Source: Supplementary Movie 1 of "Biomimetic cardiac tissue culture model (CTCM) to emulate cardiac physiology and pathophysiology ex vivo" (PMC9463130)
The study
The authors build a culture device for 300 µm thick slices of pig left ventricle. Each slice is glued to a 7 mm wide support ring in a chamber of culture medium. Below the medium, a thin silicone membrane separates it from an air chamber, where a pneumatic driver cycles the pressure. Graphite electrodes in the device cover give electrical pulses timed to the pressure cycle. The set rate is 1.2 Hz (72 per minute).

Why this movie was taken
It is part of the basic description of the device and shows a slice mounted in it during the imposed cycle. It is a plain colour camera view with no fluorescent marker, one panel, no labels, clock or scale bar. The methods describe a camera with a macro lens at a 51° angle, 30 frames per second, at room temperature; this probably applies here. About half of the file's frames are repeats. The culture day, medium and peak pressure are not stated for this movie; normal settings (80 mmHg peak) are likely. The paper does not say which part is which in the view.

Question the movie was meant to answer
Does the tissue move during the imposed cycle, and if so, how and with what rhythm?

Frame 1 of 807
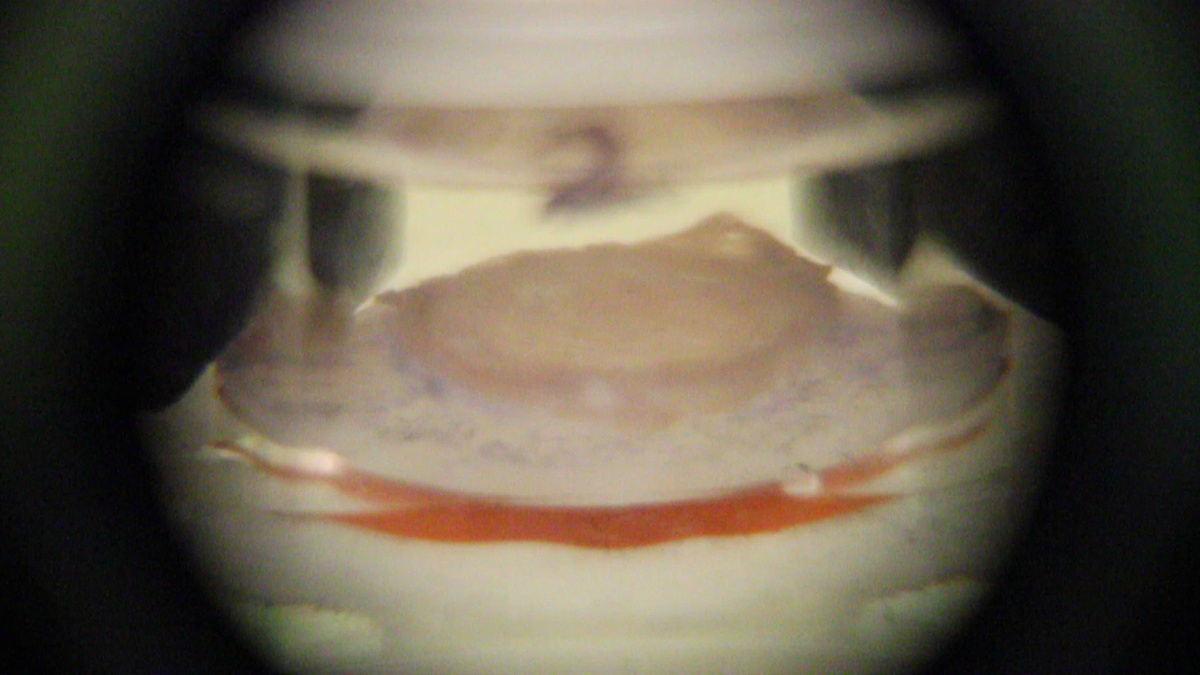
The system is a living slice of pig left ventricle, probably the pale, opaque disc in the middle, glued to its support ring, with the dark posts on either side likely to be the graphite electrodes. At 300 µm the slice is thin enough for oxygen and nutrients to reach its cells by diffusion, yet it keeps cardiomyocytes, fibroblasts, vessel cells and collagen in their native arrangement. In healthy myocardium, a pulse depolarises the cardiomyocytes, gap junctions spread the excitation, and calcium entry triggers calcium release from the sarcoplasmic reticulum, so that myosin pulls on actin and the tissue shortens. In the heart, filling stretches these cells before each beat. The device imitates that sequence: air pressure moves the membrane, the medium transmits the load to the slice, and pulses are timed to the cycle.

The movie asks whether the slice moves at the set 72 cycles per minute. Here the tissue looks continuous and attached, with a raised surface and a small peak at its far margin, perhaps a fold or thicker edge. One frame cannot show whether this height is its resting shape or a pressure-driven bulge. Later movement could be passive stretch, active contraction or both, and outline alone may not separate them.

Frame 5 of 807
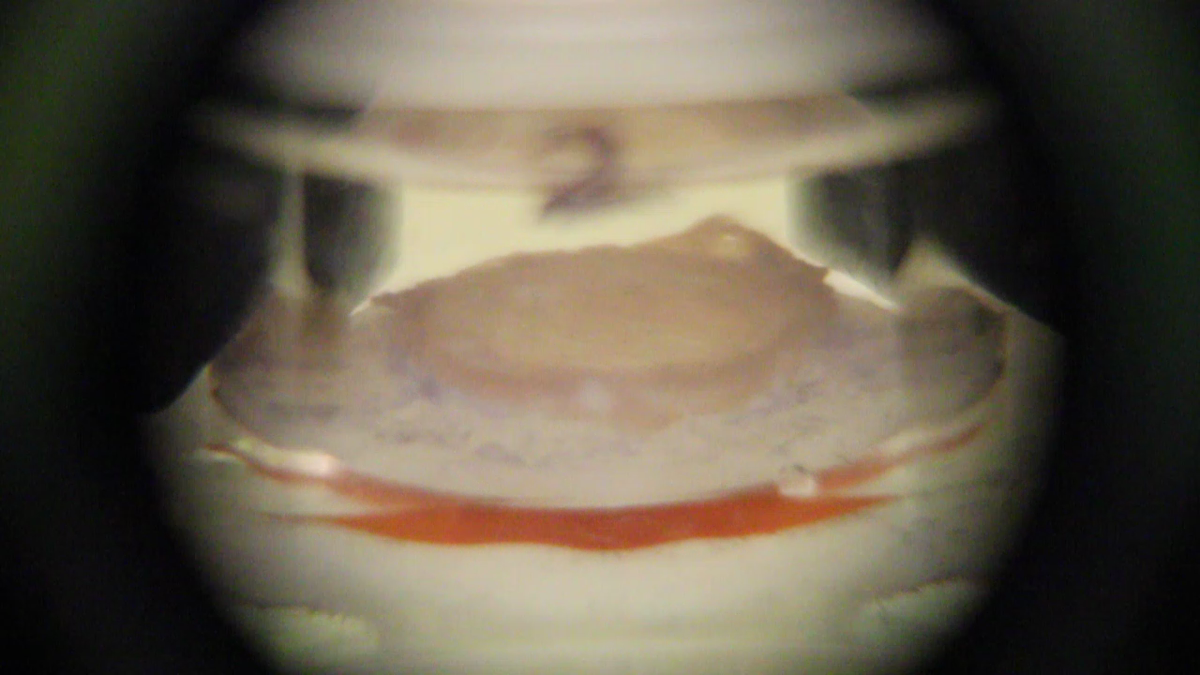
The slice holds its shape over this short interval, with no clear contraction or stretch. Its domed surface keeps the same height and the far-margin peak keeps its form. The tissue and surrounding support make at most a very slight sideways shift together, which points to movement of the mount or camera. Muscle shortening should instead change the slice's outline or move its surface relative to the support.

Four frames probably cover only about 0.07 to 0.13 s, depending on how the repeats were added, against 0.83 s for one set cycle. The steady shape therefore fits a quiet part of the cycle, perhaps the relaxed phase, when cardiomyocytes would have low calcium and few myosin heads bound to actin. A held pressure plateau would look similar, so neither the phase nor the tissue's ability to contract can be read yet.

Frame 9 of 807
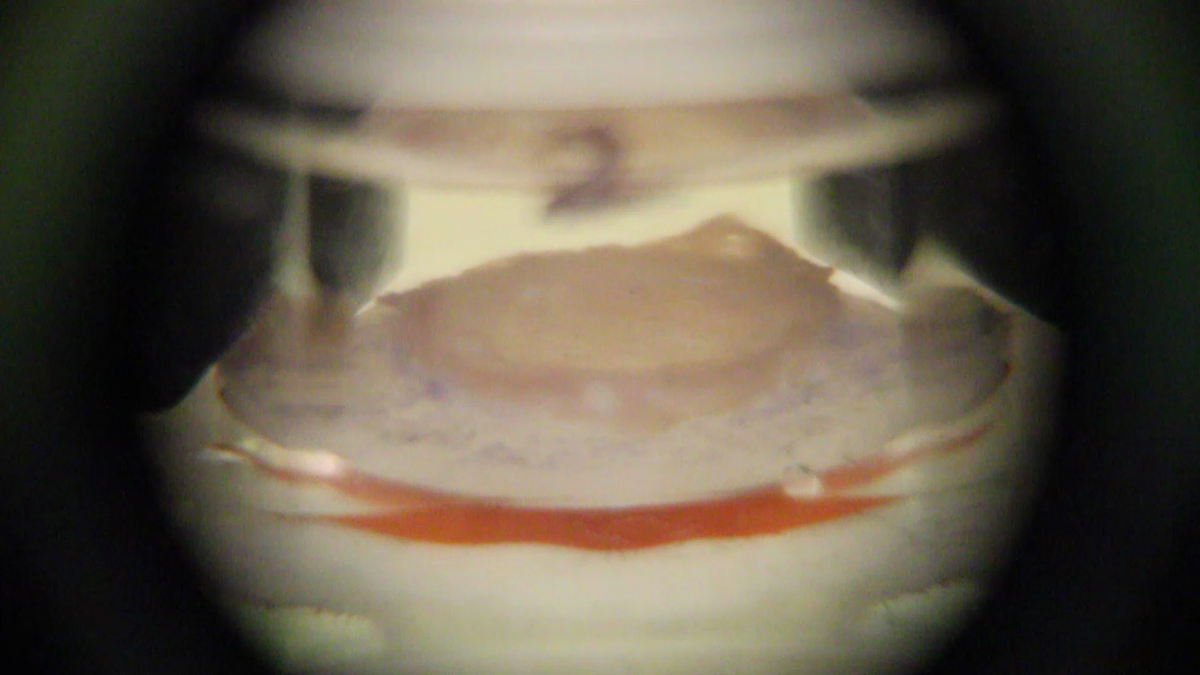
The slice is still mechanically quiet, with no visible shortening, stretch or bulging. Its far-margin peak keeps the same form and the same distance from the tissue edge, and the domed surface does not measurably rise or sink. The slice, its support and the nearby posts shift slightly sideways together, as before, so this remains movement of the chamber or camera. Pressure from below should mainly lift or bow the slice, and muscle shortening should draw its surface across the fixed rim.

Since the first frame, only about 0.13 to 0.27 s has probably passed, up to a third of the set cycle. In healthy myocardium, shortening normally begins within tens of milliseconds of a pulse, so the cardiomyocytes have probably not started a strong twitch here. They may be between pulses. A nearly isometric contraction against the glued ring could, however, raise tension with little shape change, so stillness does not show that the cells are inactive.

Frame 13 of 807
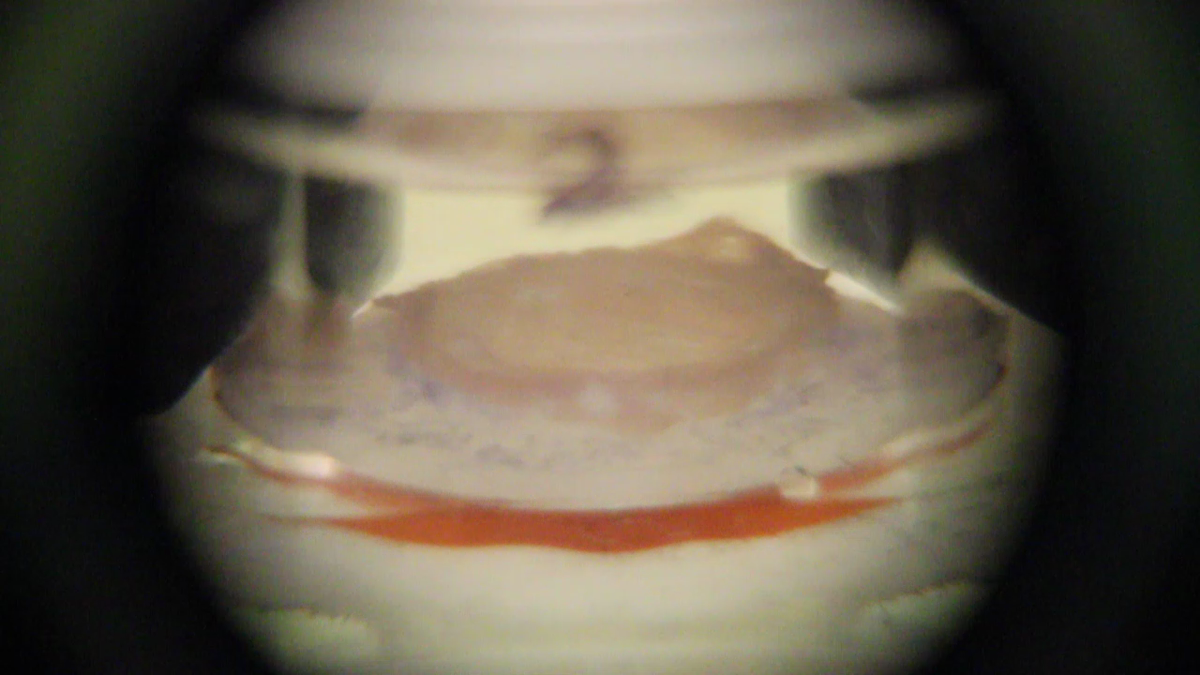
The slice remains mechanically quiet, with no visible contraction, stretch or pressure-driven bulge. Its dome and far-margin peak keep their form, and the tissue edge stays the same distance from the nearby post. The slice, support and posts drift together slightly, which again points to movement of the camera or chamber.

The quiet period has now probably lasted 0.2 to 0.4 s, up to about half of a set cycle. That still fits the interval between beats, when calcium would have been pumped back into the sarcoplasmic reticulum or out of the cells, leaving cardiomyocytes relaxed. If the recording was made at room temperature, slower calcium removal and cross-bridge cycling should prolong each twitch, so a strong shortening would be unlikely to begin and end unseen here. A weak or nearly isometric contraction remains possible, as does a steady pressure load. If the imposed cycle is running and moves the slice visibly, a change should appear within the next half second or so.

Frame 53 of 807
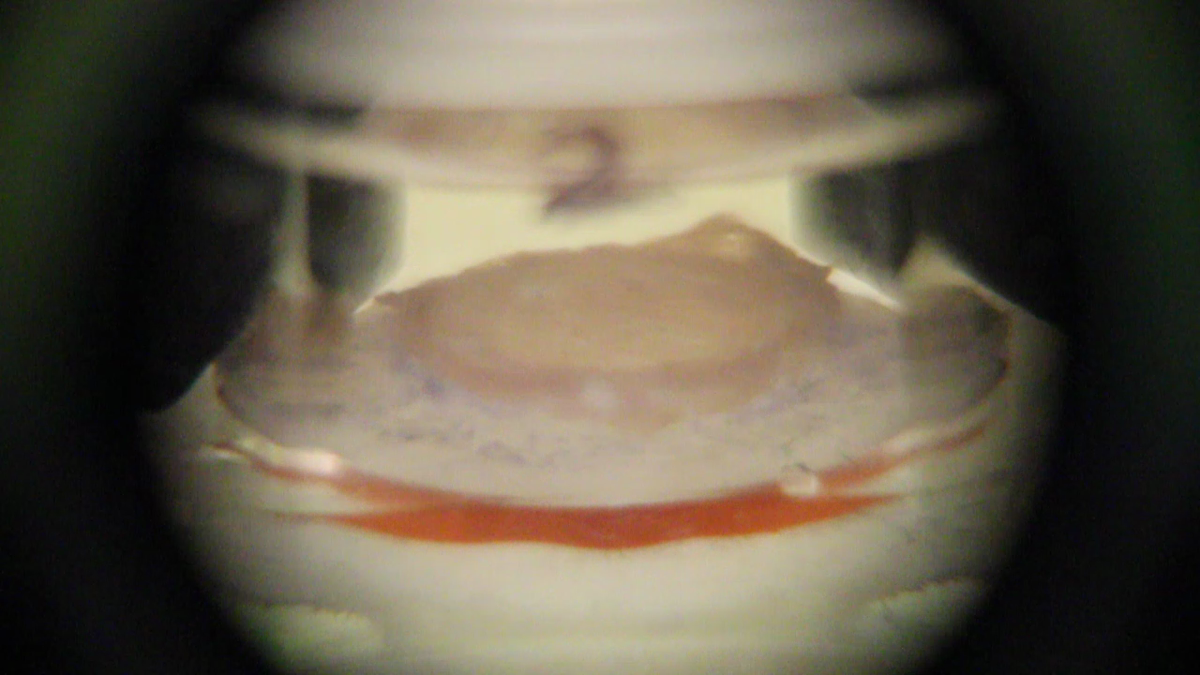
The slice now makes one complete movement inside its fixed rim. Shortly after the interval begins its centre drops, stays low for about 20 frames, then rises to its former height and holds it to the end. While the centre is low, small marks on the tissue face lie nearer the near rim by about a tenth of the slice's visible width, the pale area narrows and oblique streaks appear. The margin, far peak and support keep their spacing, so a shift of chamber or camera cannot explain it. Each switch takes only about two or three frames, with steadier stretches between.

Pressure from below should lift the centre, so the raised, smoother shape is probably the loaded one, with titin and collagen stretched, and the low, streaked shape the released one. The cover's rim also settles slightly toward the slice while the centre is low and lifts again with it, as a fall and return of chamber pressure would produce. The earlier stillness was then probably a held load rather than a relaxed pause. Contraction could also flatten a dome held at its edge, so paced cardiomyocytes may add to the drop. The low phase lasts about 0.3 to 0.65 s, depending on how the repeats were added; one cycle gives no rhythm.

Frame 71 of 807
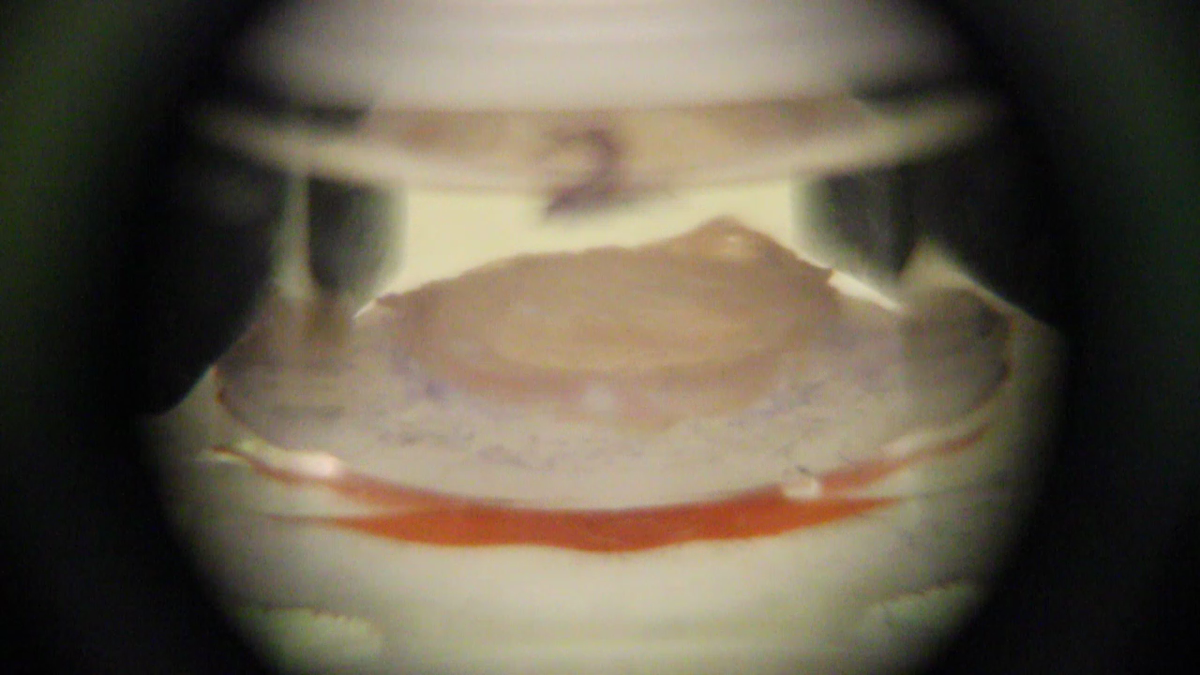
The slice's centre drops a second time within its held rim, so the movement is repeating. The face stays smooth and raised for most of the interval; then, about five frames before the end, marks on it jump toward the near rim, the pale area narrows and the oblique streaks return. The margin, far peak and support keep their spacing apart from a tiny shared shift, and the cover's rim again settles slightly toward the slice.

This drop comes 50 frames after the first. If the repeats double 30 frames per second to 60, that is 0.83 s, the set cycle; at 30 frames per second it would be 1.7 s, twice the set cycle, so the shorter timing is much the likelier. The tissue is therefore probably following the drive. If pressure lifts the slice from below, the drop is its release, when stretched titin and collagen pull the tissue back and the slackened surface may fold or show its fibre direction as streaks. A paced twitch timed to the same moment could help flatten the centre, and the outline alone cannot separate the two.

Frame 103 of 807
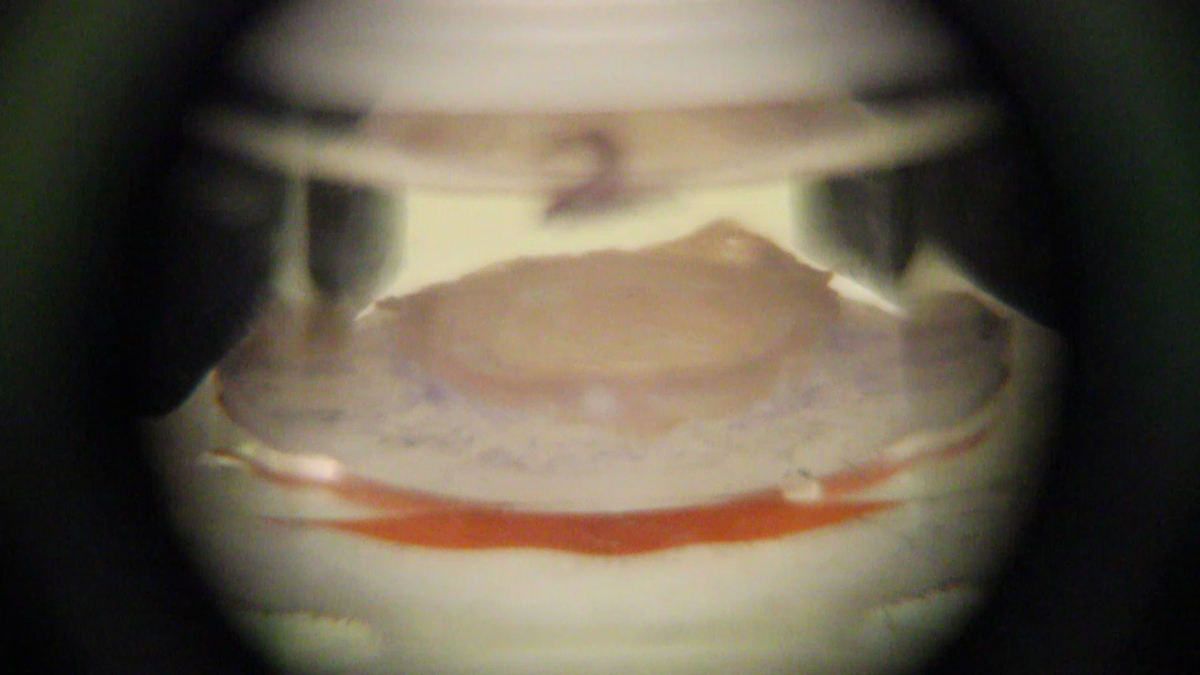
The slice's centre rises back to its smoother shape, so the streaked state was again temporary. The low, streaked phase continues for about 14 frames of this interval; then the streaks vanish within two or three frames, and the face looks broad and even for the rest. The tissue margin and far peak keep their spacing from the posts, and the small downward shift is shared with the chamber.

The low phase lasted about 19 frames, like the first one, and this rise comes 50 frames after the previous rise, so both edges of the cycle repeat at the same interval. Two fairly steady states joined by fast switches fit pressure being applied and released, moving a sheet held at its rim. Raising the centre from below would stretch cardiomyocytes, collagen and the titin springs inside the cells, mostly in the middle; release would let them recoil. Pressure alone could do this, even in tissue that was not contracting. A paced twitch could add to the drop, but no inward pull on the margin shows it.

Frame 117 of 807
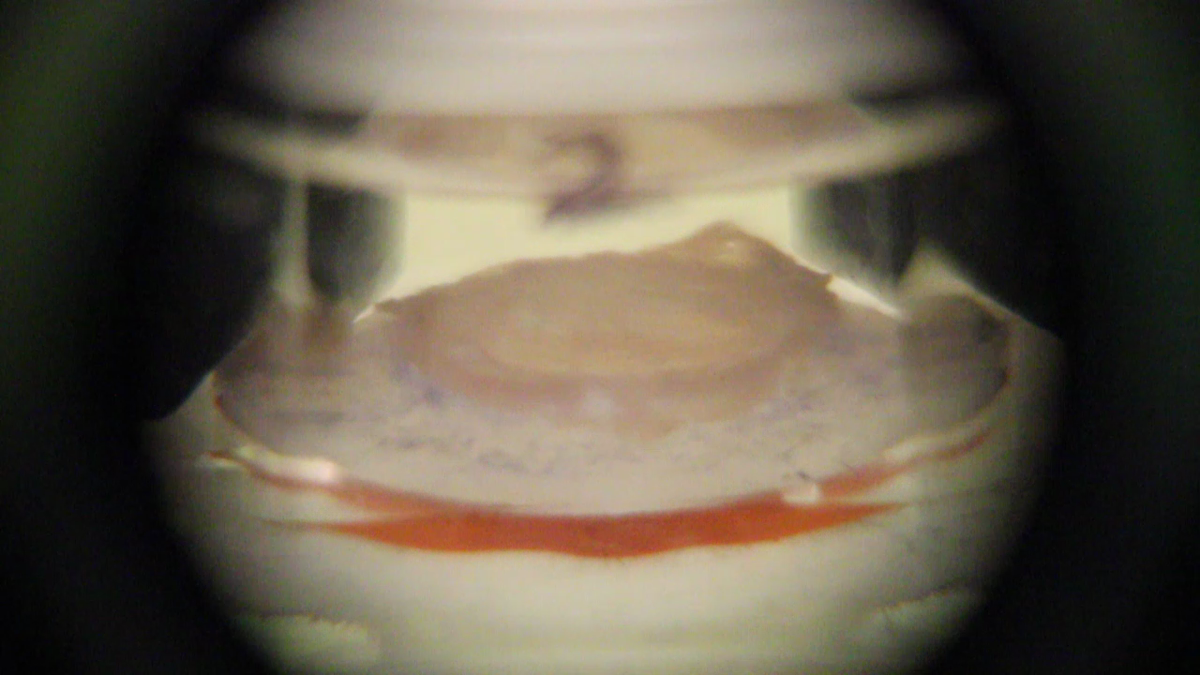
The slice's centre drops for a third time, in the same way. The face stays smooth and raised for nearly the whole interval; only in the last two or three frames do its marks shift toward the near rim, the pale area narrow and the oblique streaks reappear. The margin and far peak hold their place on the support.

This drop comes 50 frames after the previous one, the same gap as between the first two. At 60 frames per second, with 30 doubled, that is 0.83 s, matching the set 1.2 Hz. The raised phase between the two low phases lasted about 31 frames, or 0.5 s, longer than the low phase of about 0.3 s.

The streaks may be bundles of cardiomyocytes and collagen, or shallow surface folds, that show when the lowered tissue slackens. The switch takes less than about 0.05 s after a long steady spell, which suits a pressure step better than a twitch, whose force grows and fades as calcium rises and is cleared. A contraction riding on the same step is still possible.

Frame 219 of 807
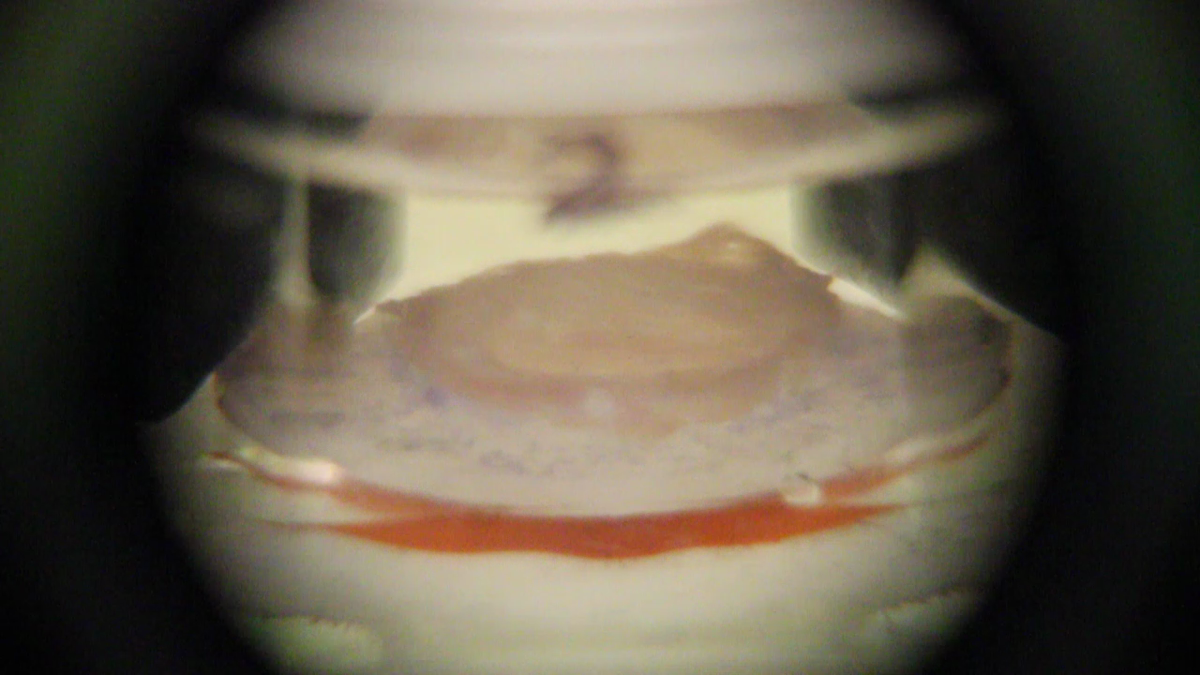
The slice completes two full cycles and ends, as it began, in its lowered, streaked state. Its centre rises, drops, rises and drops again, spending about 30 frames up and 20 frames down each time, with every switch over in two or three frames. The margin and far peak stay in place, so the deformation is still confined to the centre.

At 60 frames per second this gives drops 0.83 s apart, the set 1.2 Hz, with about 0.5 s raised and 0.33 s lowered. The cover's rim keeps moving with the tissue, settling as the centre sinks and lifting as it rises, which supports chamber pressure as the common cause.

The raised position is reached again almost exactly after each drop, and no sag or tearing appears, so collagen and titin are probably stretched to the same limit each time. While low, the centre rebounds slightly and then keeps sinking slowly until the next rise. This could be viscous creep of the tissue, pressure still draining, or paced cardiomyocytes shortening, which the glued rim would limit; the view does not separate these.

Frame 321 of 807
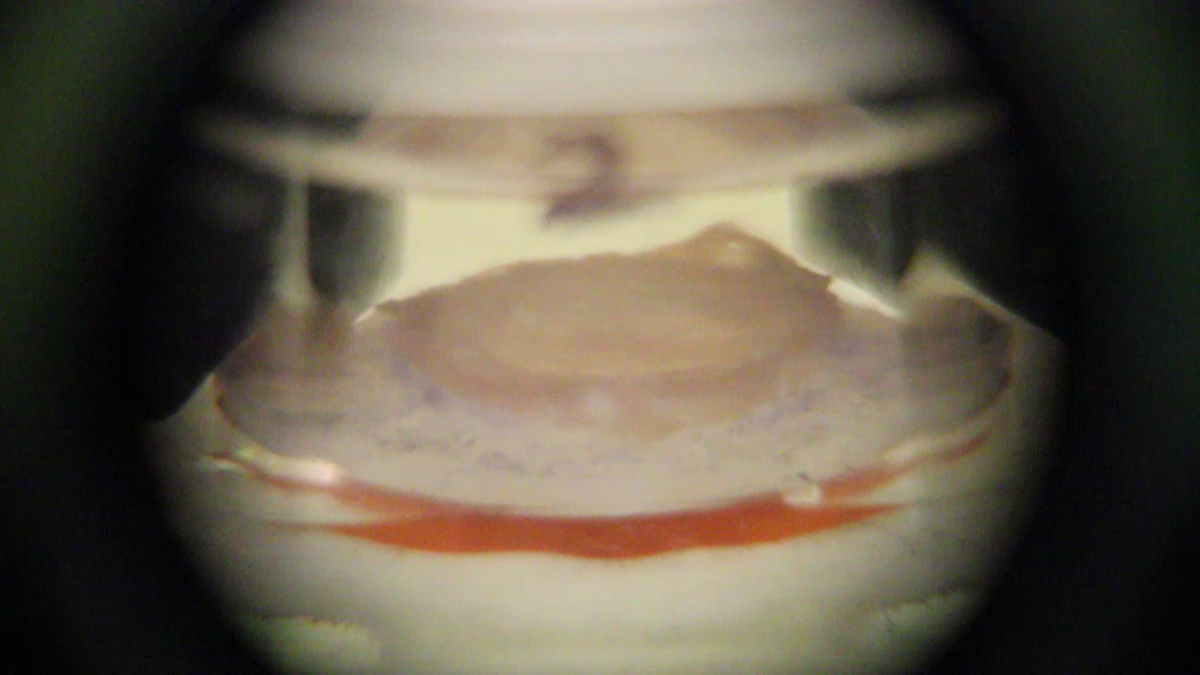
The slice goes through two more full cycles and ends in the lowered, streaked state. Its centre rises, drops, rises and drops, and each swing is as large as those before: marks on the face move by about a tenth of the slice's visible width. The margin and far peak stay fixed against the posts, so the glued rim carries the load without visible slipping or inward pull.

The drops are again 50 frames apart, 0.83 s at 60 frames per second, so the rhythm holds at 1.2 Hz without a missed or extra beat. In the raised state the marks come back to the same place, which argues against growing creep.

Within the raised phase the face hardly moves. A strong twitch beginning in that phase should disturb it, so none is evident there. A contraction timed to the drop would be hidden by the much larger pressure-driven step, and near-isometric force against the glued rim would not show at all, so activity of the paced cardiomyocytes remains possible but unproven.

